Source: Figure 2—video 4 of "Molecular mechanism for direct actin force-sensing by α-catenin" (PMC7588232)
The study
The authors use purified proteins, without cells, to ask whether force on actin filaments affects binding by the actin-binding domains (ABDs) of α-catenin and vinculin. In one assay, surface-anchored myosin motors hold filaments on glass, and adding ATP activates the motors.

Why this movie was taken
The main assay mixes two motors of opposite direction, myosin V and myosin VI; this is a single-motor version with myosin V only. It uses the wild-type human αE-catenin ABD at 2 μM. Two-colour TIRF movies, shown in greyscale. Left: rhodamine-labelled actin filaments. Right: ABD labelled with JF-646 through a Halo tag; the high ABD concentration gives a high fluorescence background. Top: without ATP. Bottom: with ATP (100 μM in the methods). In this assay the two conditions are recorded one after the other in the same chamber. Images were taken every 2 s; the printed clock runs from 0 to 100 s. Scale bar 20 μm. The panel labels do not name the motor; that comes from the caption.

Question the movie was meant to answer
With myosin V as the only motor, how do the actin filaments and the α-catenin ABD signal on them compare without and with ATP?

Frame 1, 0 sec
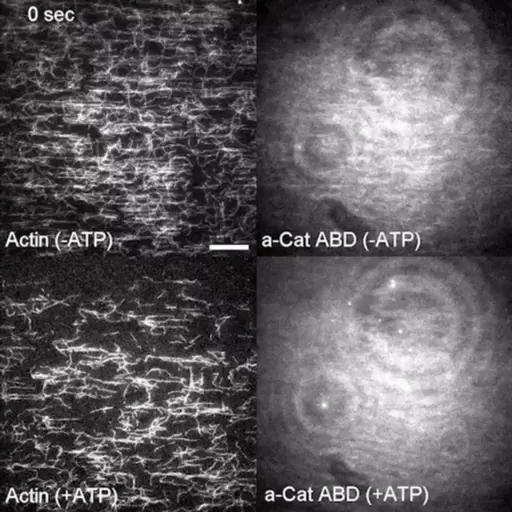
Purified actin filaments lie on glass coated with myosin V and bathed in 2 μM α-catenin ABD, the domain that in cells couples the cadherin–catenin adhesion complex to F-actin. Without ATP, myosin V heads should grip actin in rigor and hold it still. With ATP, they step toward the barbed end, and because they are anchored, the filament should glide pointed end first. Myosin VI steps the opposite way, so the mixed assay creates a tug-of-war. With myosin V alone there is no opposing motor, so filaments should move under much less tension, apart from drag and uneven pulling between motors. The experiment thus probes whether motor activity without that opposition changes ABD binding.

Without ATP, a dense filament network covers the surface, mostly aligned along one axis, probably by flow during loading, with many bends and loops. The ABD forms faint streaks that coincide with the filaments, so some is bound, although unbound ABD and uneven illumination (the rings) obscure it. With ATP, filaments are already sparser, with a bare band at one edge and gaps between brighter, perhaps bundled strands. The two filament patterns do not match, so these are not visibly the same filaments thinned out. Motor-driven release before recording, flow during ATP addition or a different field could explain the sparseness. ABD still coincides weakly with actin there, standing about 2% above its local background against about 5% without ATP. Unequal display scaling could affect that ratio, so it is not yet a lower affinity. One frame cannot show gliding.

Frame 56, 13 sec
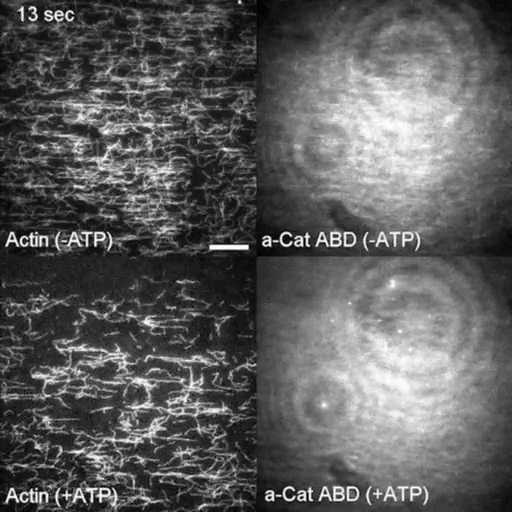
Even with ATP, filaments stay held on the myosin V surface over these 13 s. The main strands, the gaps between them, an open loop near the middle of the field and a bow-shaped filament beside it all keep their places and shapes. The only changes are small: a few thin filaments near the sparse edge fade slightly. Myosin V alone does glide actin in related assays (on cryo-EM grids, PMC13233326; about 160 nm/s for myosin-5B at 1 mM ATP, PMC6726715). At that speed filaments should have moved about 2 μm, which would be visible here, so field-wide gliding is not occurring. Inactive motor heads, filament crosslinking (possibly by the ABD itself), or motors pulling against each other on entangled strands could be restraining them; the movie cannot separate these.

Without ATP, the network is unchanged, as expected for rigor attachment.

The ABD gains no signal along actin in either condition. Its faint streaks persist without ATP, where the diffuse ABD background rises a little, and its weaker overlap with the ATP-treated strands does not increase, though the background could hide modest changes in binding.

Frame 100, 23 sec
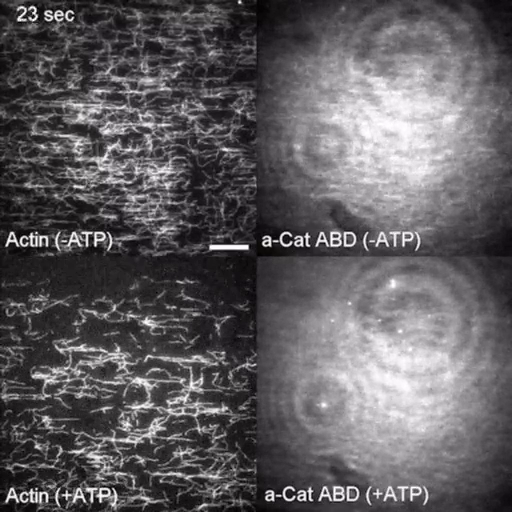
With ATP, the actin on myosin V is still held rather than gliding at 23 s. The main strands, the mid-field loop and the bow beside it keep the places and shapes they had at 0 s. The bow, which spans roughly 13 μm and stands clear of its neighbouring strand, therefore predates the recording. It may have been laid down curved when the filament landed, or buckled by motors soon after ATP was added; nothing here shows motors feeding it. A tangled cluster near the sparse edge also keeps its shape. What does change is that a few thin filaments near that edge lose signal, a little more than any do in the rigor-held network without ATP, which would fit slow release by cycling motors.

The ABD does not respond with any gain. Its faint streaks persist without ATP, and no clear signal appears on the bow or the held strands with ATP. The few bright ABD spots there stay fixed and do not trace filaments, so they are probably aggregates stuck to the glass rather than actin-bound ABD.

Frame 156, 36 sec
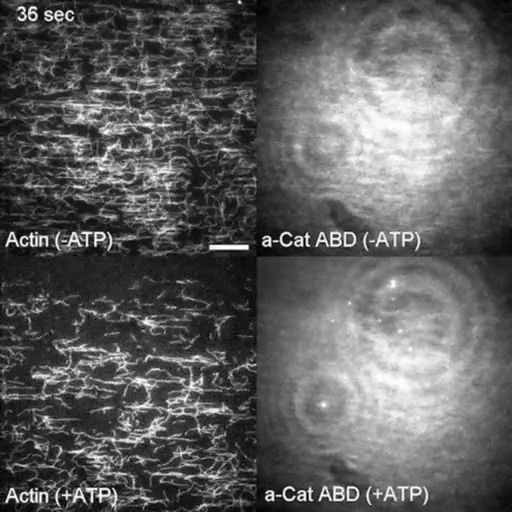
With ATP, the first clear local event on the myosin V surface is a filament letting go. A thin segment that joined the tangled cluster near the sparse edge to a neighbouring crossing filament is intact until about 33 s and missing at 36 s. Its two ends stay put, so it did not glide away. It may have detached and swung out of the thin TIRF layer, or snapped; a filament held at only a few points, with motors that release on binding ATP, could do either. Elsewhere the loop, the bow and the main strands keep their shapes, probably held by inactive heads or crosslinks.

Without ATP, the rigor-held network keeps its pattern.

The ABD again gains nothing on actin in either condition, and its faint contrast along filaments drifts slightly down. With ATP, its compact spots stay put, and one small spot in the sparse area becomes a little more distinct at about 27 s. Its compact, stationary form suggests ABD sticking to the glass rather than binding along a filament. So far, activating myosin V has not visibly increased ABD binding, within the limits of the high background.

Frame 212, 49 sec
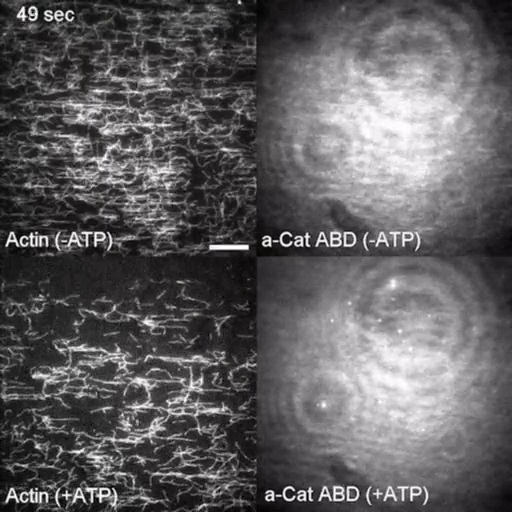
With ATP, a loosely held actin segment shows how myosin V attachment can fail locally. The link between the cluster and its crossing neighbour returns at about 41 to 46 s along its old line and is gone again by 49 s. Returning to the same line means the segment was not lost at 36 s; it probably lifted out of the TIRF layer and settled back, then detached or broke. The rest of the network does not glide: the main strands, mid-field loop and bow hold their shapes. A curve as stable as the bow is probably pinned at several points by motors or crosslinks, rather than a loose segment fluctuating freely or a buckle that keeps growing. Thin actin near the sparse edge is meanwhile fading, with about a tenth of its initial traces now largely gone.

Without ATP, the rigor-held network remains essentially unchanged.

The ABD signal shows no rise along actin with ATP. Its compact spots, including a faint companion beside the brightest one, stay where they were and brighten slightly, but they do not outline strands, so ABD sticking to glass remains more likely than cooperative binding along filaments. The high background still leaves weak binding unresolved.

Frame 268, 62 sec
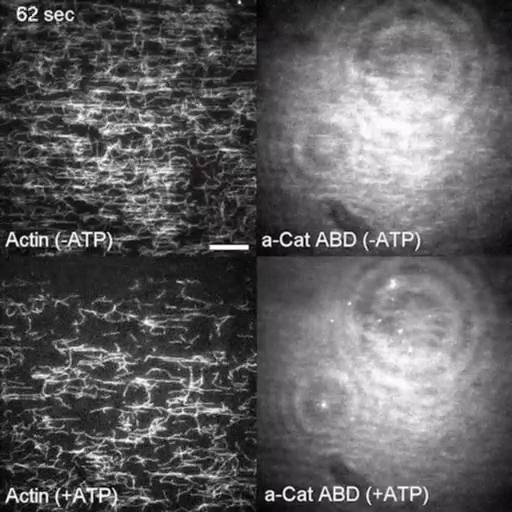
Myosin V still holds most of the actin in place a minute into the ATP recording, but actin is slowly leaving the sparse side. The long strands, mid-field loop and a curled filament at the field's edge keep their shapes. Around the cluster, where the linking segment has gone, a short free end on the crossing filament now bends out to one side, as a released end could. Filaments near the sparse edge have lost about 17% of their signal since the start, against about 6% in the same part of the field without ATP, so this is more than bleaching alone would predict; thin filaments drop out where they lie rather than reappearing nearby. Even at 200 nm/s, steady gliding would have carried filaments about 12 μm by now. In other studies myosin V steps at far lower ATP (1 to 10 μM, PMC7211485), so ATP shortage is a less likely brake than inactive heads or crosslinks. Without ATP, the rigor-held network is unchanged.

The ABD still shows no gain along ATP-treated strands, and its compact spots, including the faint companion beside the brightest one, stay fixed.

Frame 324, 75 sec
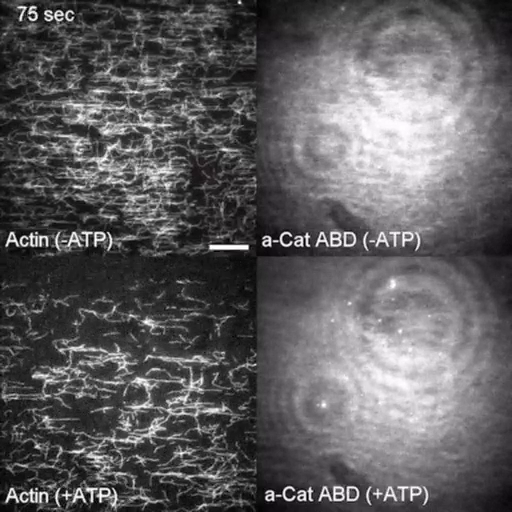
With ATP, actin keeps coming off the sparse side while most of the myosin V-bound network stays restrained. The tangled cluster has visibly eroded by 75 s, to a little over half its starting signal, and the bent free end beside it is shorter. About a sixth of the initial actin traces near that edge are now largely gone, and no new filaments appear beside them, so the loss looks like release or breakage rather than gliding. The long strands, the mid-field loop and the bow hold their positions. Without ATP, the rigor-held network is unchanged.

The ABD still does not accumulate on the ATP-treated strands. In optical-trap work, load passed through the α-catenin ABD itself lengthens its bond with actin (PMC9402232). Here the ABD floats free, so any force effect would have to come from a change in the pulled filament, and 75 s should be long enough for a strong one to show. Its absence fits low tension without an opposing motor, but tension is not measured here, and the background could hide a modest change.

The compact ABD spots stay fixed, as expected for ABD stuck to glass.

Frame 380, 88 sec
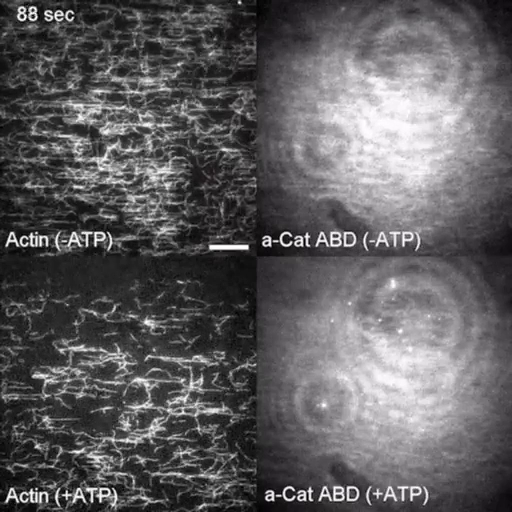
With ATP, the myosin V-bound actin does not glide through 88 s, but it continues to be lost. The long strands, mid-field loop and neighbouring bow keep their places. The cluster near the sparse edge is now reduced mainly to a thin hook, and about a fifth of the initial actin traces on that side are largely gone; the loop's crown also begins to dim. Without ATP, the rigor-held network is unchanged.

Lack of gliding does not by itself mean lack of force: active motors pulling on a filament pinned by inactive heads or crosslinks could stretch it even without myosin VI. The many bends that persist argue against strong tension along those stretches, since a pull between distant attachments should straighten them, although closely spaced attachments could preserve a curve. A link between absent ABD accumulation and low tension is therefore plausible but unproven.

The ABD shows no gain along the ATP-treated strands, including the brightest ones, and its compact spots remain fixed.

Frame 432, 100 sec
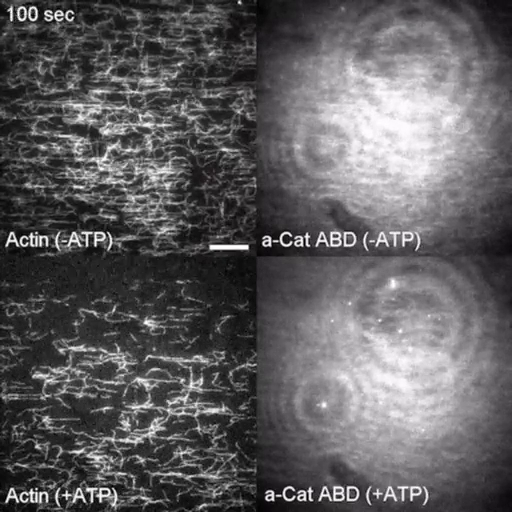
The mid-field actin loop, stable until now, gives way at one side just before the end: at about 95 to 97 s its intact arm pinches and a gap opens below the crown. The arm's lower part stays where it was, so a strand probably detached or snapped there rather than slid away; which of these, and whether motors pulled it apart, the movie does not show. The long strands and the bow stay in place, and actin near the sparse edge has fallen to about 70% of its starting signal. The network without ATP stays still and loses only a few percent, as rigor attachment predicts. The ATP-associated differences are therefore sparser actin, already present at the start, and slow local loss and breakage, rather than gliding. Early release by cycling motors is a probable cause of the initial sparseness, but loss during solution exchange or a different field remains possible because the recordings were sequential.

The α-catenin ABD ends with no gain along actin with ATP; its weak overlap with filaments has, if anything, declined, while fainter but clearer streaks remain without ATP. Myosin V alone thus produced no obvious rise in ABD binding here. With the high background, unequal actin density and unmeasured tension, the movie can neither exclude a modest change nor show that opposing motors are required.

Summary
Surface-anchored myosin V holds actin filaments in 2 μM α-catenin ABD. Without ATP, its heads should grip actin in rigor, and the dense network stays essentially still from 0 to 100 s. With ATP, the heads should cycle and step toward the barbed end, gliding free filaments pointed end first with no opposing motor.

Here the actin with ATP is already sparser at 0 s, through motor release, loss during solution exchange or a different field; the two filament patterns do not match. Filaments then do not glide. The main strands and a bow-shaped filament, present from 0 s, stay in place to 100 s. Actin is instead lost slowly and locally, mostly near the sparse edge, where signal falls about 30% by 100 s against about 6% without ATP. One linking segment vanishes at 36 s, returns and is gone by 49 s; the cluster it joined erodes to about half; and the mid-field loop opens at about 95 to 97 s. Inactive heads or crosslinks probably restrain the rest.

The ABD coincides faintly with actin without ATP and more weakly with ATP. Neither increases. Compact, fixed spots do not outline strands.

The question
Partly answered. With myosin V alone, ATP is associated with sparser actin, slow local loss and no rise in ABD along the remaining filaments. ABD over actin stands about 5% above its local background at the start without ATP and about 2% with ATP, and drifts down to about 4% and 1.4% by 100 s. ABD signal on filaments is therefore, if anything, lower with ATP, although display scaling, background and unequal actin limit a per-filament comparison.

This is consistent with single-direction motor activity failing to enhance binding strongly. Tension and motor activity were not measured. The mixed-motor condition is not in this movie; in the study's companion mixed-motor recording the ABD plainly outlines filaments with ATP. That contrast fits a need for opposing motors but does not prove it, because filaments here barely moved.

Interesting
1. Actin does not glide despite ATP. Inactive motor heads or ABD crosslinks could pin it. The absence of field-wide gliding is fairly certain, the cause is not. Removing dead motors, omitting ABD and varying ATP, with tracking of filament ends, would separate these.

2. Curved actin persists while other segments detach or break. The bow keeps its shape from 0 to 100 s, so it formed before recording. Closely spaced attachments could preserve it, and low tension is possible. I am moderately confident of pinning and unsure about tension. Sparse dual labelling of motors and actin, with fluctuation analysis or a calibrated tension probe, would help.

3. Actin loss with ATP is concentrated beside the bare edge. Motor release with few remaining attachments is a likely cause; uneven bleaching is less likely because the same part of the field barely dims without ATP. Longer recordings with low motor density, or capped and unlabelled controls, would test whether segments detach, break or shorten.

